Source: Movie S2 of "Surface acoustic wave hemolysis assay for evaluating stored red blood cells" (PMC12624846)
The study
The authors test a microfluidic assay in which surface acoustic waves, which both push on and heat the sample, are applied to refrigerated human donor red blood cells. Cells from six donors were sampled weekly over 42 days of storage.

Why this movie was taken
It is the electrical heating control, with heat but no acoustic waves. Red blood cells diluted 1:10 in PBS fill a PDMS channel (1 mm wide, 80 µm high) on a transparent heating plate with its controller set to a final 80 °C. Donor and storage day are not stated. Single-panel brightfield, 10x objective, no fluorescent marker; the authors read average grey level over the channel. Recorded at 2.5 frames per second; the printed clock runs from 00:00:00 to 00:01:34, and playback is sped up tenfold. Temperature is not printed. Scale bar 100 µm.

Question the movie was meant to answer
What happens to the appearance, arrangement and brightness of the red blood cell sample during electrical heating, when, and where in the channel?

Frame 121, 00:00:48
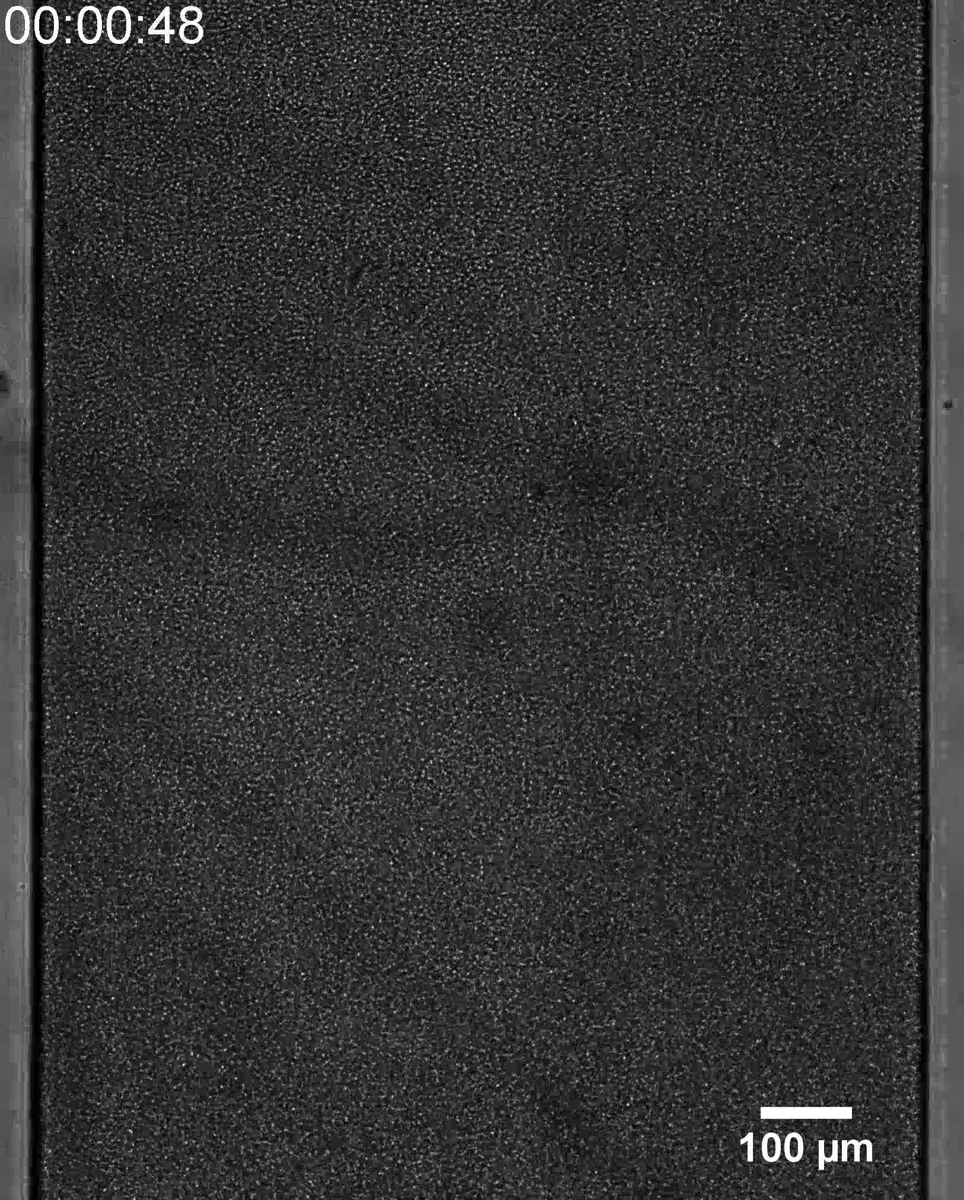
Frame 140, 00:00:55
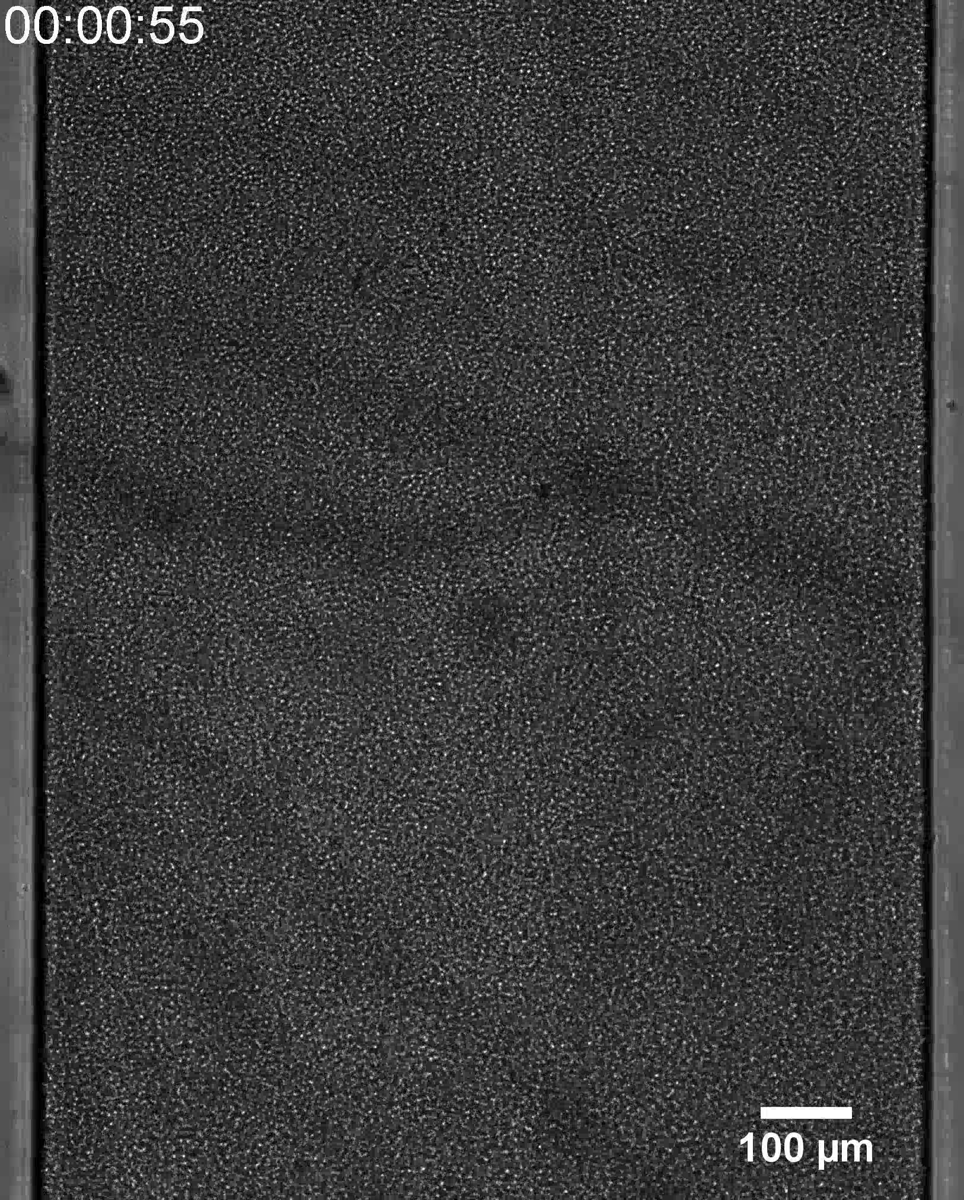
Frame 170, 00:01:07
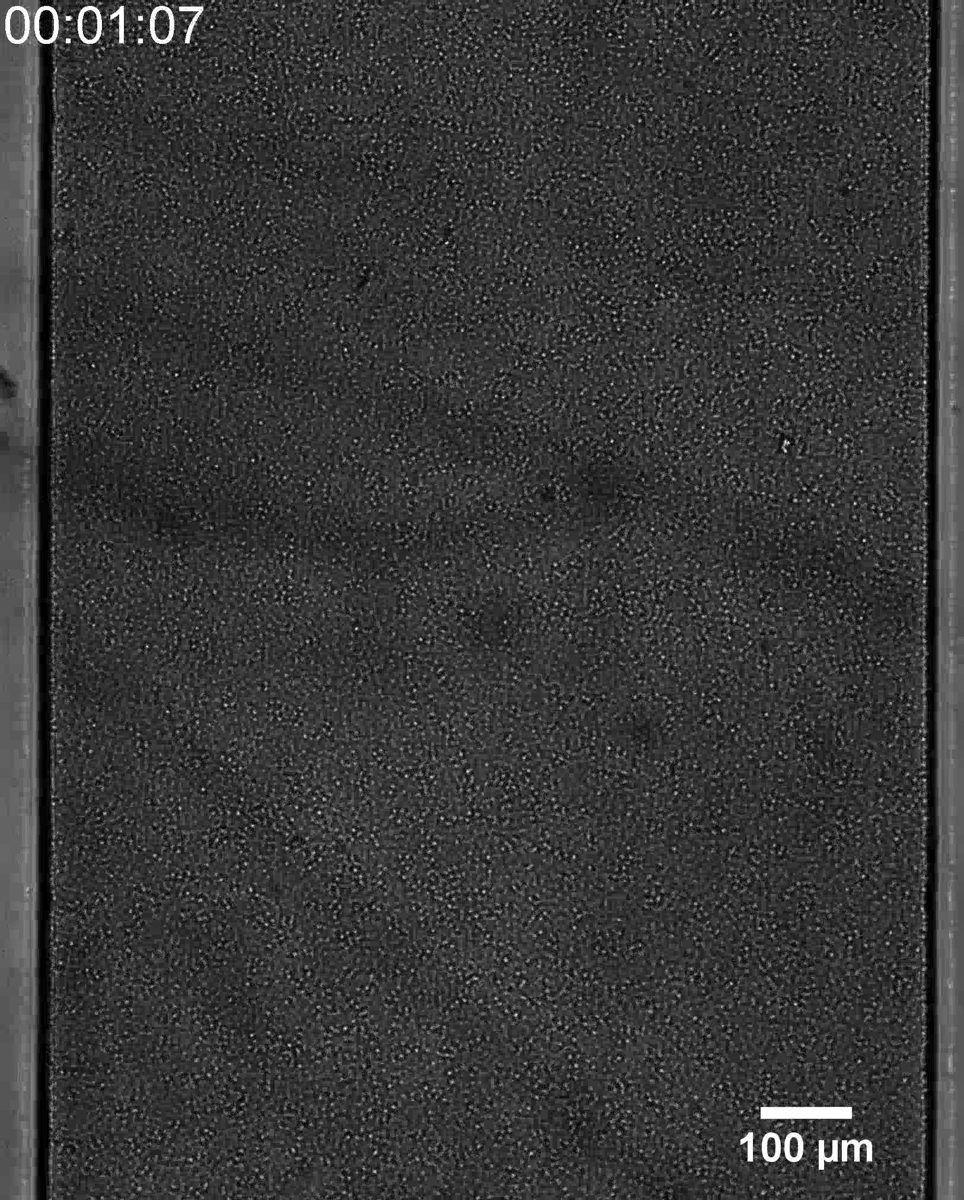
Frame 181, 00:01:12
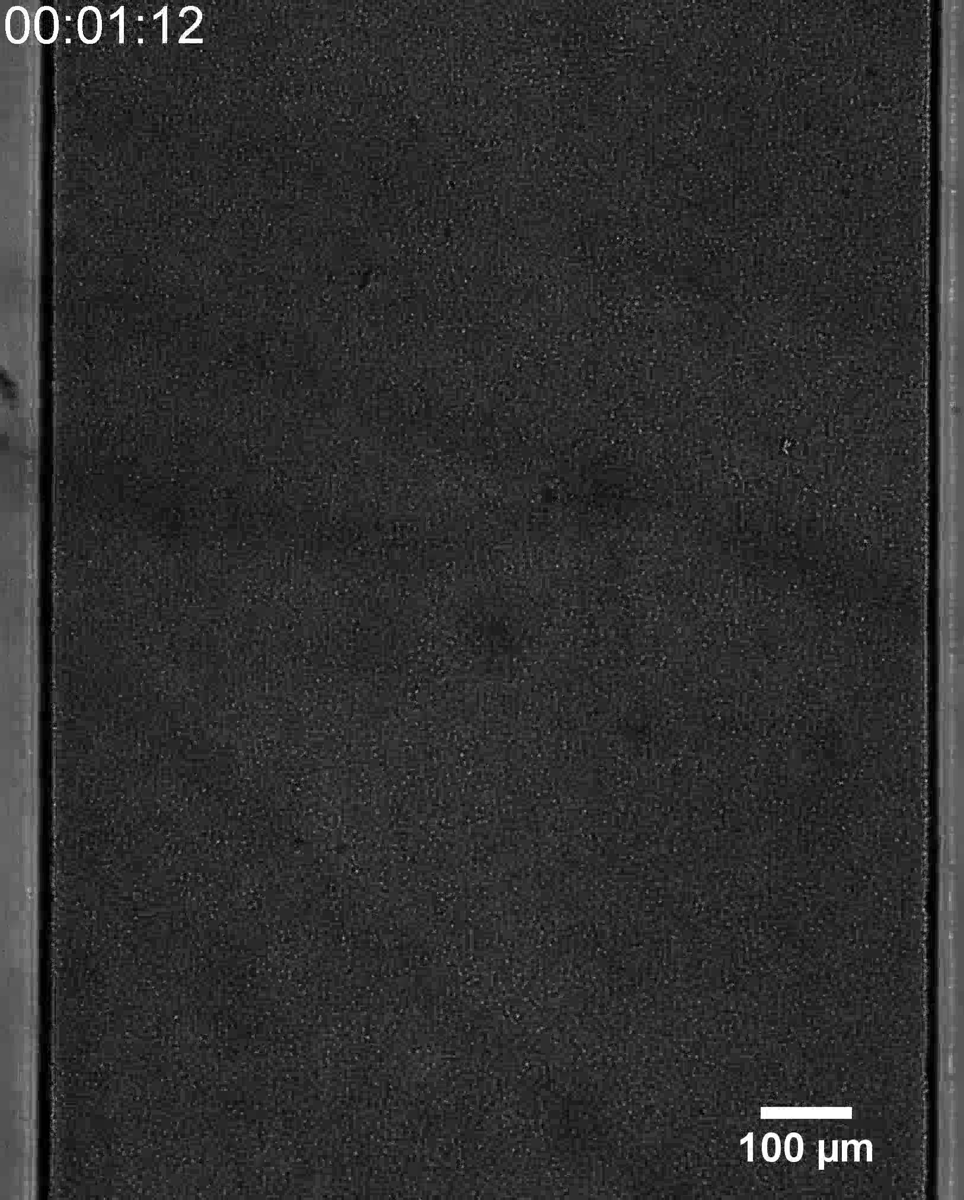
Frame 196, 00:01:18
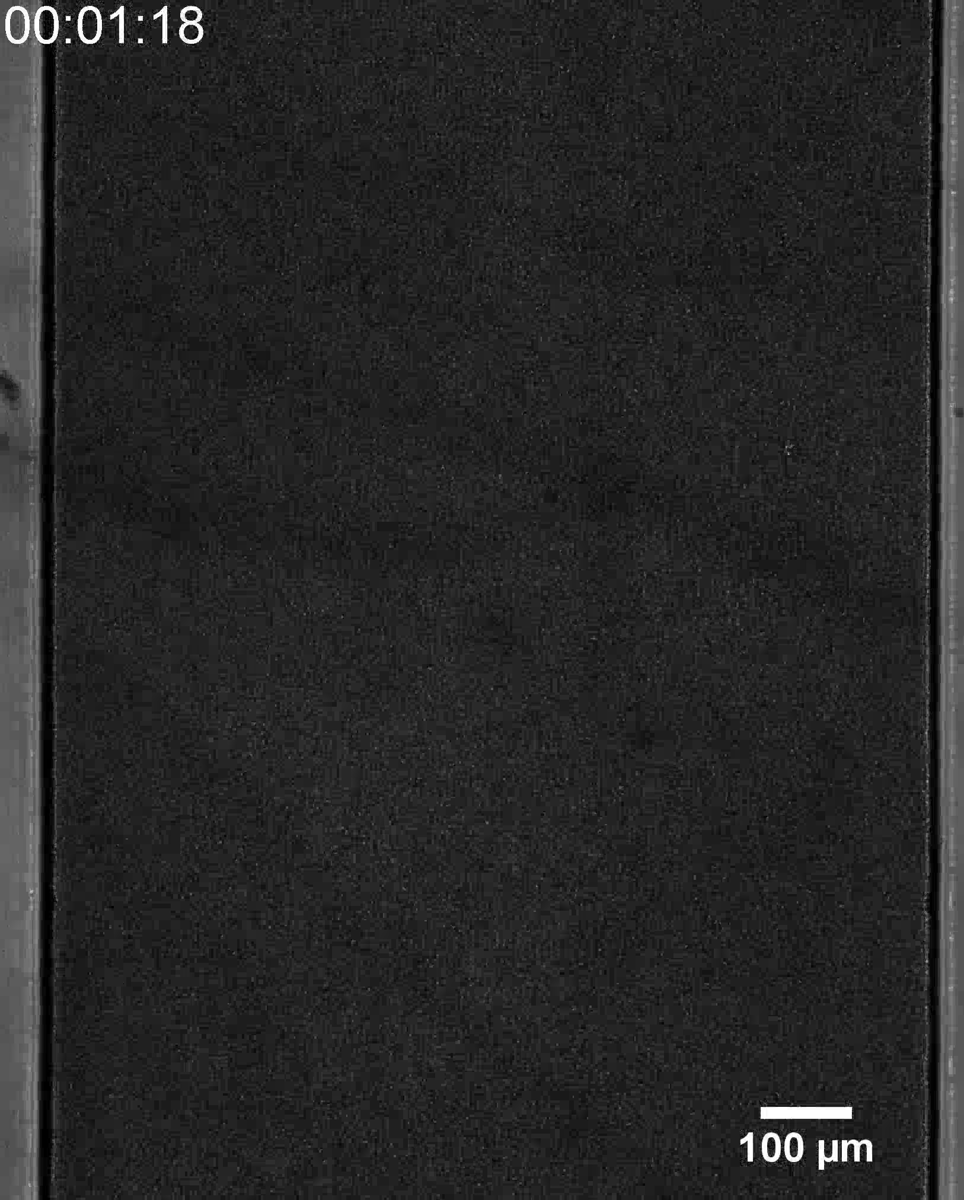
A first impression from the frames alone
Sample starts darkening while almost all cells are still at their sharpest. Brightness peaks at about 61-62 s, when the cells are crisp separate dots. It then falls before the first flat gaps appear (about 63-64 s) and well before half the cells are gone (about 68 s). The fall is similar where cells vanish and where they remain. If the peak marked completed lysis, most cells should already have lost contrast. Something optically dense may start earlier, either haemoglobin changing inside cells that are still closed or a slow leak before visible collapse. If so, a grey-level peak reports where two opposed processes balance, not a lysis endpoint. The order is seen; the cause is inference.

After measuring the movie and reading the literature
Brightness peak comes before most cells visibly disappear
In one movie of heated red blood cells the brightness peak called the "hemolysis point" occurs while practically all cells are still visible, and in the one companion sound-wave movie the clear fluid between cells already darkens before that peak, possibly from leaking haemoglobin, which was not measured.

Three things could not be tested. Nothing here measures haemoglobin, the heating-only movie has no clear fluid between cells, and there is one recording of each kind.

The assay reads red cell fragility from the temperature at which mean grey level peaks. The authors equate this peak with membrane rupture, and a sister paper says most cells have lysed by then (PMC12728720). The first reader noticed that the heated sample starts to darken while its cells look sharpest.

That holds. Grey peaks at frame 155 (61.6 s) and contrast at 156. At the peak, 11,188 of a maximum 11,216 dots are visible; half are lost at frames 169-170, about 6 s later. A steady PDMS strip and steady wall edges make lamp or focus poor explanations. Regions that keep cells longer darken almost as much (0.965 against 0.950 at frame 162).

The inference needs trimming. After a one-frame start, darkening lags contrast loss: 30% against 55% by frame 170. In this movie, collapse of the first cells and rapid spread of their contents would be enough. Haemoglobin changing inside closed cells is neither needed nor excluded.

The acoustic movie adds more, because sound gathers cells and leaves clear gaps. In 31 of 31 measured gaps the fluid was over 5% darker before the grey peak. The mean fell 3% by frame 200 and 11% at the peak, frame 216. Meanwhile cell zones brightened from 52 to 77 and peaked at about 225, so no lamp change explains both. Cells grew crisper while gaps darkened; sharp cells need not be sealed cells. This also weakens the heating result: visible dots there could already be leaky.

Leaking haemoglobin is the simplest cause of the gap darkening, but it is inferred. Against it, onset shows no relation to distance from cells (p 0.56), gap darkening at the peak is only about 40% of its later value on a log scale, and edge strips drift too much to be a reference. Vesicles or stray light could contribute.

My reading is that, in these two movies, the peak is where brightening cells and darkening fluid cancel, near the start of visible collapse. Whether this changes donor comparisons is untested. The paper plots the peak and prints a crisp-cell image as "hemolysis point" (Figs 3A, S2B, S3A) without remark. Falling scattering during release (PMC11987960) and stronger absorption of heated haemoglobin (PMC13559164) are known. What is left is a caution about one assay. Supernatant haemoglobin before and at the peak would decide it.

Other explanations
1. Lysis mostly complete at the peak, remaining dots being emptied or heat-fixed ghosts. FOR: grey rises 28% from frame 127 to 155 before the peak; sharpness does not prove closure (SAW); PMC12728720 states most cells are lysed at the peak. AGAINST: 99.8% of dots remain visible; SAW gaps have only about 40% of their frame-244 log-darkening, an end value that includes denaturation. Not excluded without free haemoglobin; about 20-25%.

2. Haemoglobin changing inside closed cells. FOR: heated oxyhaemoglobin absorbs more (PMC13559164, near infrared); EHC tiles in the top contrast fifth still darken to 0.960 at frame 162. AGAINST: SAW cell-free gaps darken while cell zones brighten; EHC darkening lags contrast loss. As main cause about 15%; as contributor not excluded.

3. Simple simultaneous onset in EHC: first cells collapse and their haemoglobin spreads quickly. FOR: maxima one frame apart, contrast loss then leads; early-losing regions slightly darker. Enough for EHC alone; about 50% as the whole EHC account. Does not explain the SAW gaps darkening before the peak unless leak starts earlier there.

4. Focus drift or lamp. AGAINST: steady left strip and wall edges in EHC; opposite changes in SAW gaps and zones. Under 5%.

5. Stray light or membrane vesicles too small to resolve darkening the SAW gaps. FOR: no distance relation. AGAINST: brightening cell zones would be expected to add stray light, not remove it (inference); gaps stay textureless. About 20-25%.

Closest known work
Nearest: PMC12728720 (opened in part; same method, sickle cell blood). Same curve and rightmost peak, called "the critical point at which the majority of RBCs had been lysed". Left as new: a count showing 99.8% of dots still visible at the EHC peak in one movie, and 31 of 31 clear gaps darkening before the SAW peak in another.

PMC11987960 (opened in part; detergent lysis): scattering falls as lysis proceeds and is separated from haemoglobin absorption; pre-hemolytic sphering alters the signal. The same opposition of optical effects is therefore known; no heating, channel or grey peak.

PMC13559164 (opened in part): heating raises oxyhaemoglobin absorption through ferric forms; near infrared, cell-free haemoglobin from lysed blood, in Intralipid.

PMC10097772 (opened in part): electroporated single cells swell, then expel haemoglobin in jets; different trigger.

PMC12624846 (opened in part): source paper.

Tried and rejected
- Position tracking of 11,397 dots: decays symmetrically about the reference frame, so early "losses" are tracking decay; replaced by dot counts and flat area.
- Darkening running ahead of contrast loss in EHC: came out against, it lags after the first frame.
- A darkening front spreading from cells into SAW gaps: came out null (rho 0.11, p 0.56); gaps are small and diffusion fast, so weak evidence either way.
- SAW edge strips as lamp reference: opposite drifts of several per cent, unusable.
- Frame jumps: largest at frames 90-96, far from the event.
- Cannot be run on these files: free-haemoglobin assay, spectra, cell-free heated control, fixed-focus repeat, pre-peak fluid brightness in EHC.

